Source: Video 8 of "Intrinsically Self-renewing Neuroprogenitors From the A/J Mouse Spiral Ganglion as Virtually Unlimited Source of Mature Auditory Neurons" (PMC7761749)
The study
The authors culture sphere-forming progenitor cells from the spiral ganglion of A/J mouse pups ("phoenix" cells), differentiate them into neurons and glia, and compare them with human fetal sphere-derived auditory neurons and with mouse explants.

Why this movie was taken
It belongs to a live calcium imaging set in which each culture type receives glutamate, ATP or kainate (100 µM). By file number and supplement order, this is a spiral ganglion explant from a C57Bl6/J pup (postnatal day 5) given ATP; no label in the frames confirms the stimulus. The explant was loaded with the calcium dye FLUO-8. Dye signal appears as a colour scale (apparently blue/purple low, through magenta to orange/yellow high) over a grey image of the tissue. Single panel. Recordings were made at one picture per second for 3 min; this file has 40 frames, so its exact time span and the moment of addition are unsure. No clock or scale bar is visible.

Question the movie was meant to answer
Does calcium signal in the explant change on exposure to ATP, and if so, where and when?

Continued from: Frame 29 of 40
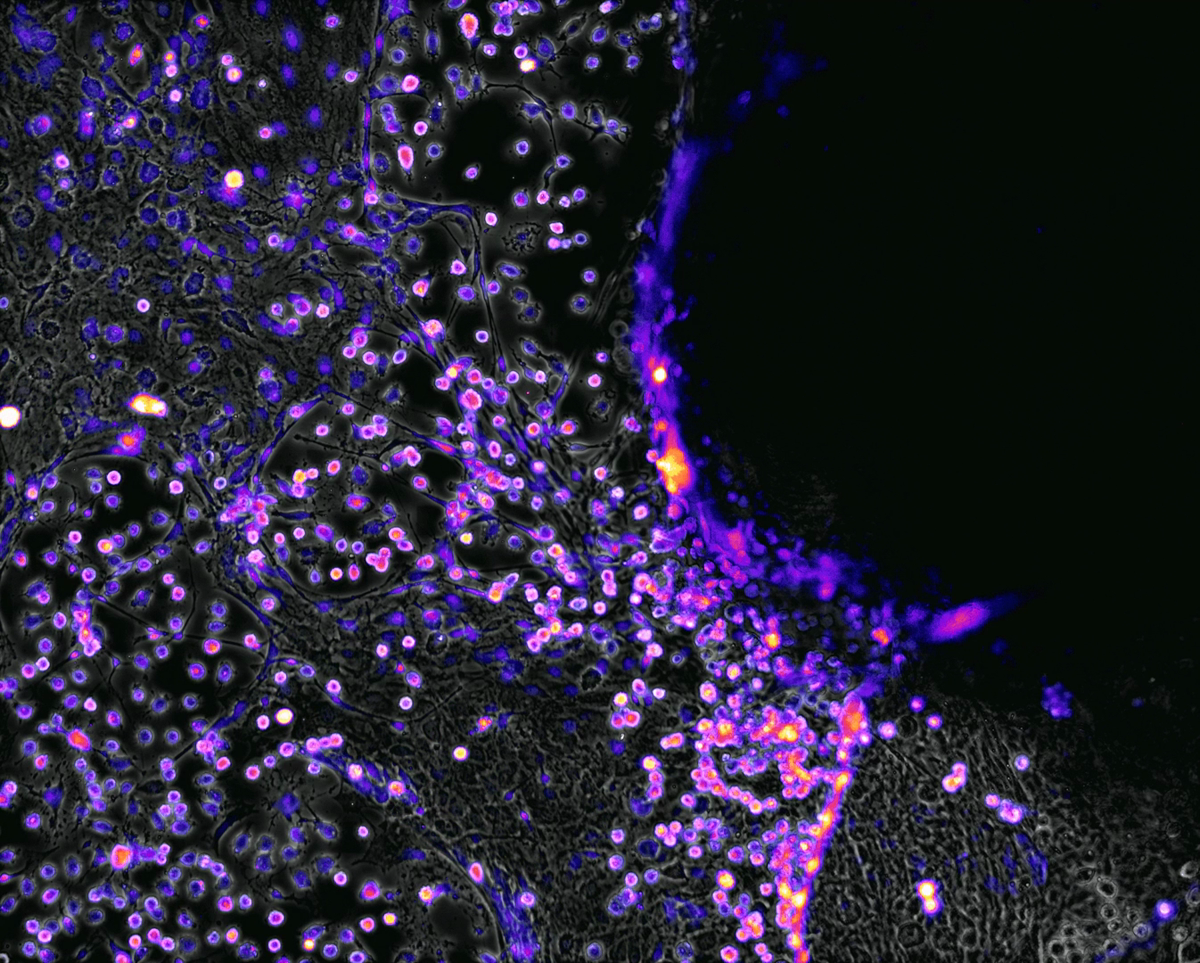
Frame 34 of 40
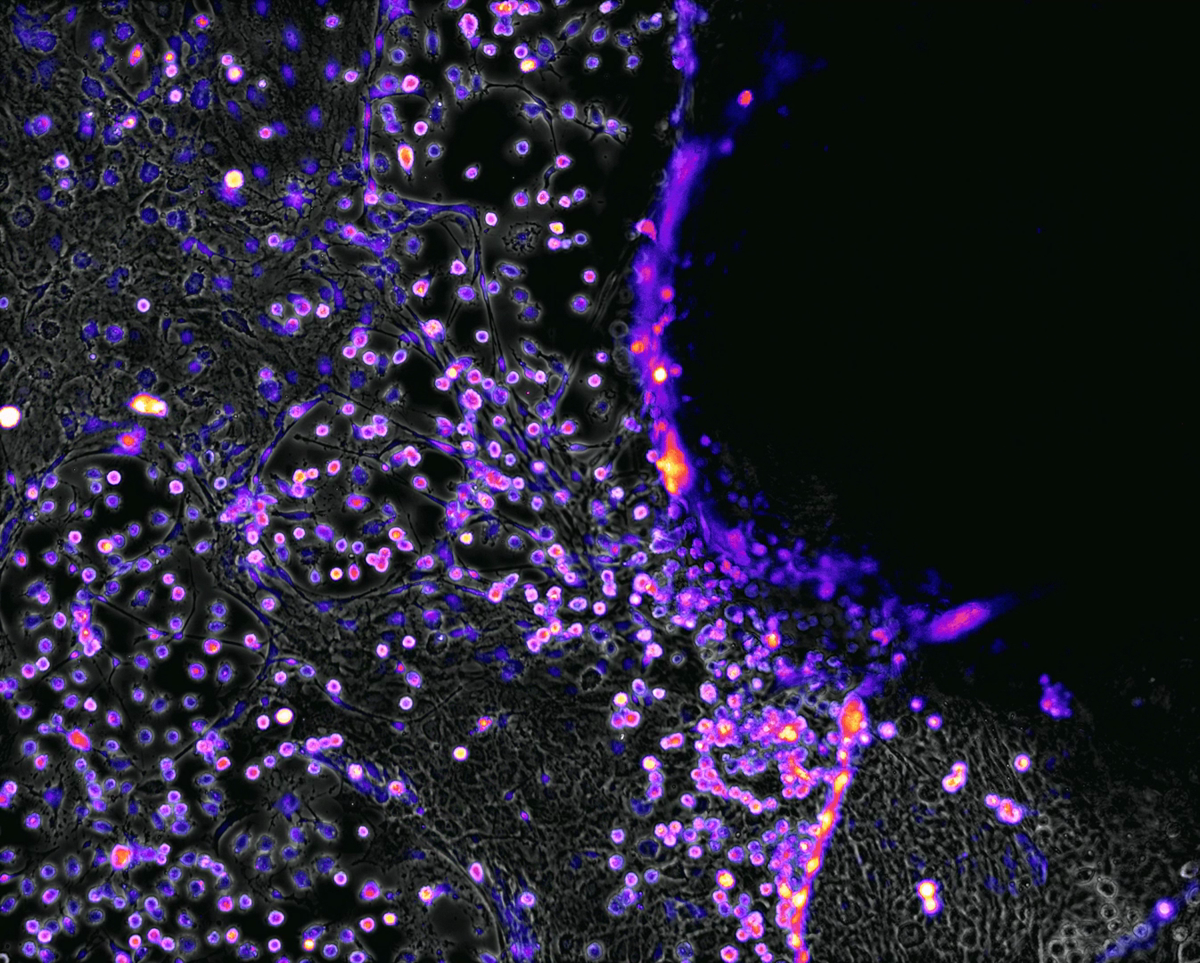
The response is now climbing the explant's upper rim cell by cell, while the margin it crossed earlier recovers. Round cells just above the very bright rim cell switch on at frames 31–32, and others higher up follow by frame 33. The tissue around them brightens more slowly. One cell near the top, over the opaque tissue, fires at frame 32, before some cells lower down. This break in the order argues against a strict cell-to-cell relay and fits dissolved ATP reaching cells that differ in sensitivity or exposure.

Behind this advance, FLUO-8 signal falls along the lower margin. The cell near the projection that switched on around frame 29 has dimmed only partly by frame 34 and keeps most of its rise, which suggests continued calcium entry or slow clearance rather than one brief release. The upper-left sheet keeps clearing, whereas the bright rim patch stays high.

On the explant's far side, some round cells and an elongated strand at the corner also brighten, so ATP has probably reached that region. Most of the sheet there is still silent, more likely because it is unresponsive or poorly loaded.

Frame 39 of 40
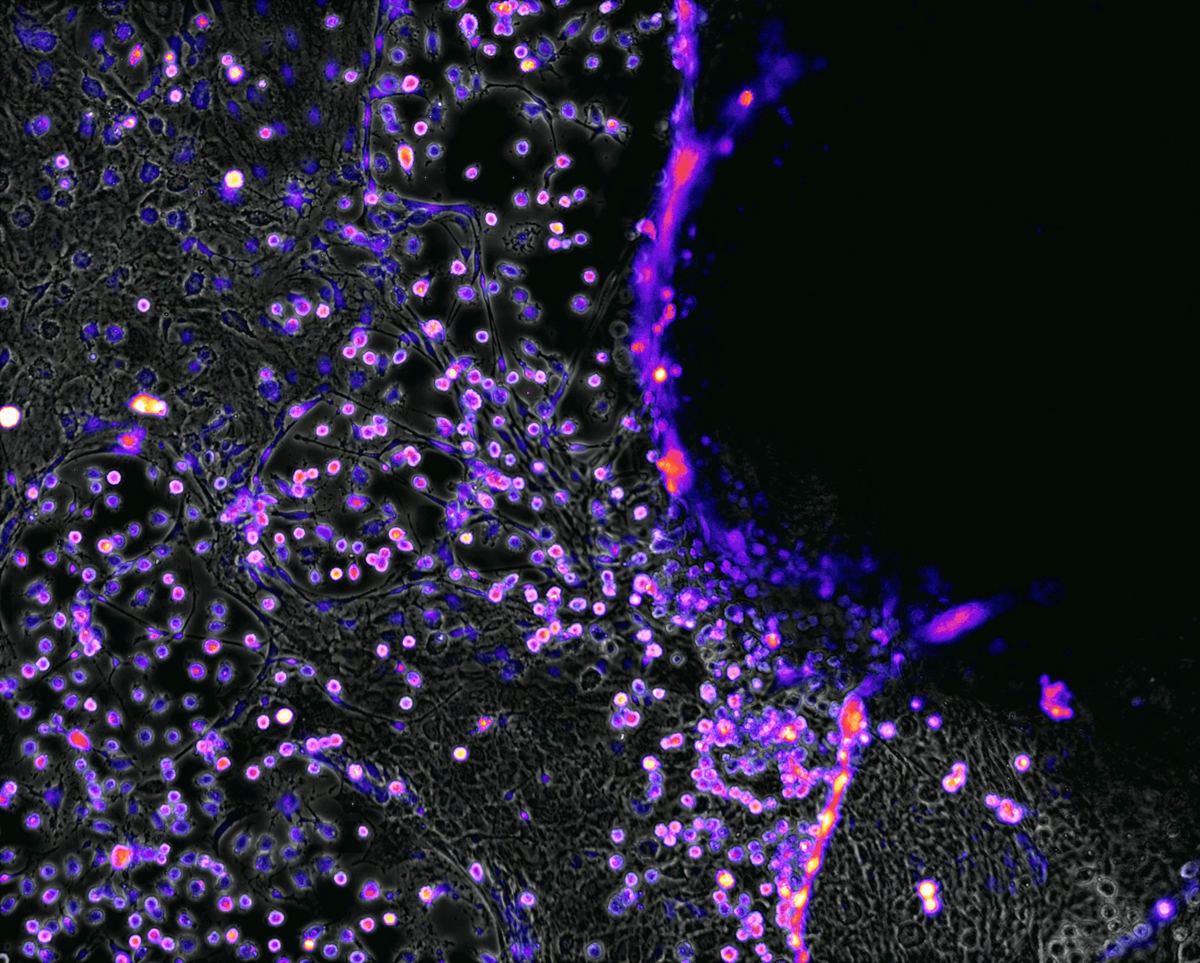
The last tissue to respond is now the explant's uppermost rim and far side, while the parts of the explant that rose earlier are starting to recover. FLUO-8 signal climbs steadily over frames 34–39 along the upper rim, with a strong patch where the rim forks, and extends to its top and into the branch over the opaque tissue. This smooth rise again looks like many overlapping cells responding in dense tissue.

On the far side, an isolated clump of cells near the explant climbs from low to strong signal, and a few faint cells appear beyond the projection. The clump has no visible bridge to other responders, which favours dissolved ATP over contact-based relay.

Lower on the rim, the brightest patch is now dimming, so its plateau was temporary, and the lower margin keeps falling. The upper round-cell cluster is clearing too, from roughly four fifths to three fifths of its peak rise. Calcium removal thus broadly trails the rise, probably through pumping and receptor desensitization, but the strand bordering the cluster rose earlier than the rim and has barely fallen. Round cells of the lower-left islands hold their signal, so bleaching explains little of this decline.

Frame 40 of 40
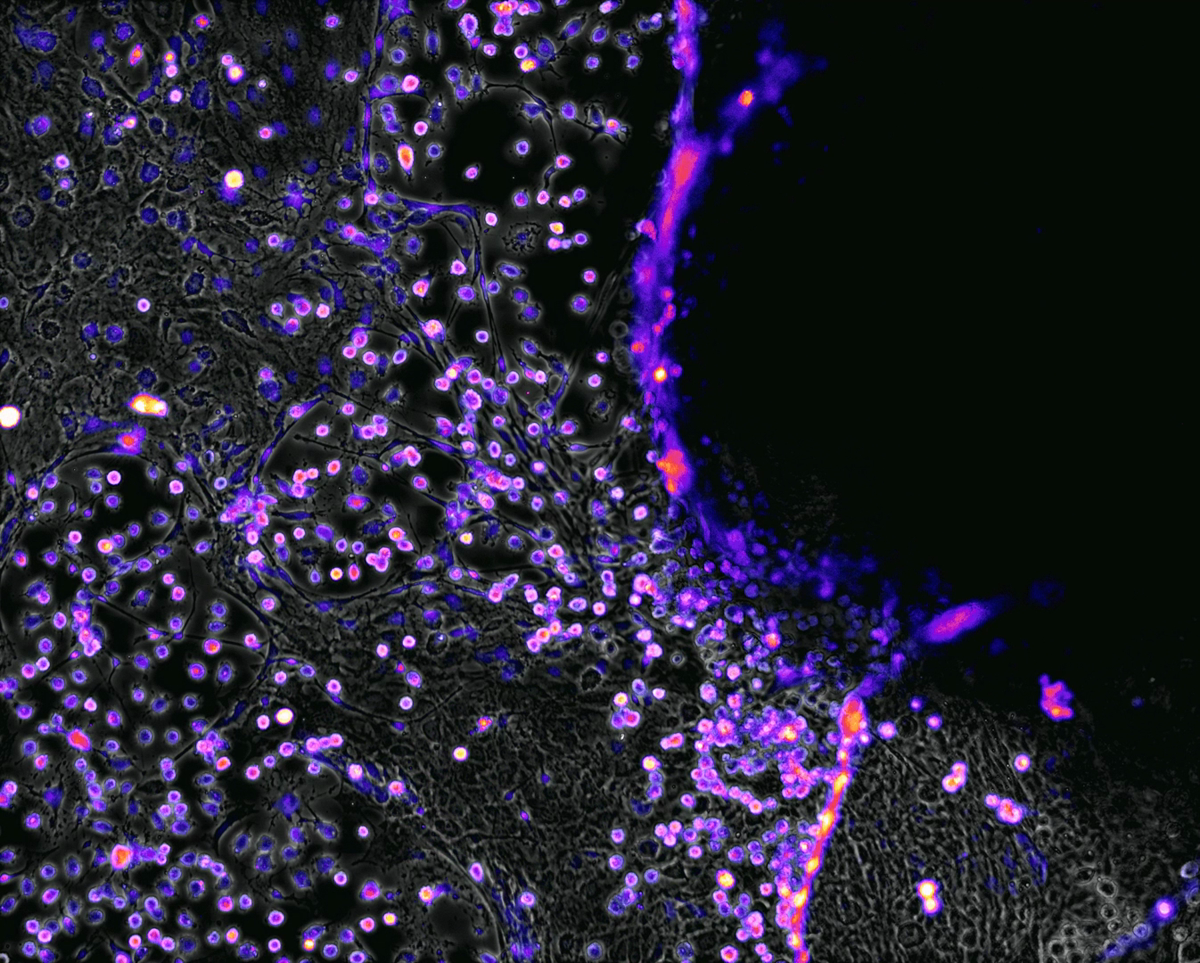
The response is still spreading in this last step. In the branch over the opaque tissue, FLUO-8 signal rises again, a rounded spot on its side becomes newly distinct and the bright cell on it strengthens. The upper rim, fork and far-side clump stay close to their previous level, so calcium entry or release there is roughly balanced by removal, though one frame cannot show whether the rim has peaked.

The recording ends before the tissue has recovered. The upper rim is still raised, and so are the packed round-cell cluster, partly cleared, and the strand along its border, although both responded earlier than the rim. Clearance therefore probably depends on cell type, receptor desensitization and local ATP breakdown as well as on when each cell was reached.

Overall, calcium rose first in elongated cells, then in the sheet and cluster, and last along the upper explant. ATP spreading through the bath fits this sequence best, but without a marked addition time or cell-type markers, neither the trigger nor a neuronal response is proven.

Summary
In this probable spiral ganglion explant, cells hold cytosolic calcium low until a stimulus opens P2X channels or drives store release through P2Y receptors, if it is ATP as file order suggests. In other cochlear work, spiral ganglion neurons express P2X receptors [PMC12831720] and supporting cells release stored calcium through P2RY1 [PMC7015667]. FLUO-8 signal rose first in elongated, glia- or fibroblast-like cells along strands (frames 2–11). The flat sheet followed (frames 11–16), then the packed round-cell cluster (frames 13–24). The explant's lower margin and rim rose over about frames 19–29, its upper rim and a detached far-side clump over frames 25–40. Recovery overlapped this advance: the early strands had lost over a third of their rise by frame 21, the sheet dimmed after frames 24–29, and the lower rim and many cluster cells later. Pumps, receptor desensitization and ATP breakdown probably contributed. Spreading dissolved ATP fits best, perhaps with local relay.

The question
The movie answers it partly. Calcium signal clearly changes, and where and when are well shown: strands by frame 11, sheet and cluster by frame 24, upper rim by frames 34–40. Nearly all round cells of the lower-left islands and most of the sheet beyond the cluster change little. Cells brighten in place and later dim while those island cells hold steady, so movement, uneven loading or bleaching cannot explain most of the change. In the companion explant movie listed as kainate, under 1% of the field brightened, against about a quarter here, so fluid addition alone is a less likely cause; that explant is a different one with few loaded cells, so it is no true control. Attribution to ATP is not shown, because the addition is unmarked, the first rise comes by frame 2, and there is no vehicle control. Latency cannot be measured, and without markers the movie cannot show that neurons responded.

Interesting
First, the strand bordering the cluster fills in by frame 29 and stays bright to frame 40 while neighbouring round cells dim. It may have slow-desensitizing receptors, weak calcium clearance or damage. The difference is clear, the cause uncertain. Calcium-free medium, P2X and P2Y blockers, and staining for glial, neuronal and death markers would test this.

Second, strong responses stop sharply at that strand: most of the sheet beyond stays silent, although round cells on it and the corner strand brighten, and a small patch of its elongated cells rises weakly and slowly until about frame 34. Low receptor expression or poor dye loading is likely; delay is less so. Ionomycin would check loading, and receptor staining would test expression.

Third, recruitment sweeps across the field toward the explant's top as one uneven front: position alone accounts for about three quarters of the variation in start time. Yet it skips cells and reaches the detached clump by frame 39. Diffusing ATP with differing cell thresholds is moderately likely; released ATP could amplify it. Apyrase, gap-junction blockers, and a tracer dye added with the ATP under reversed flow would separate these.

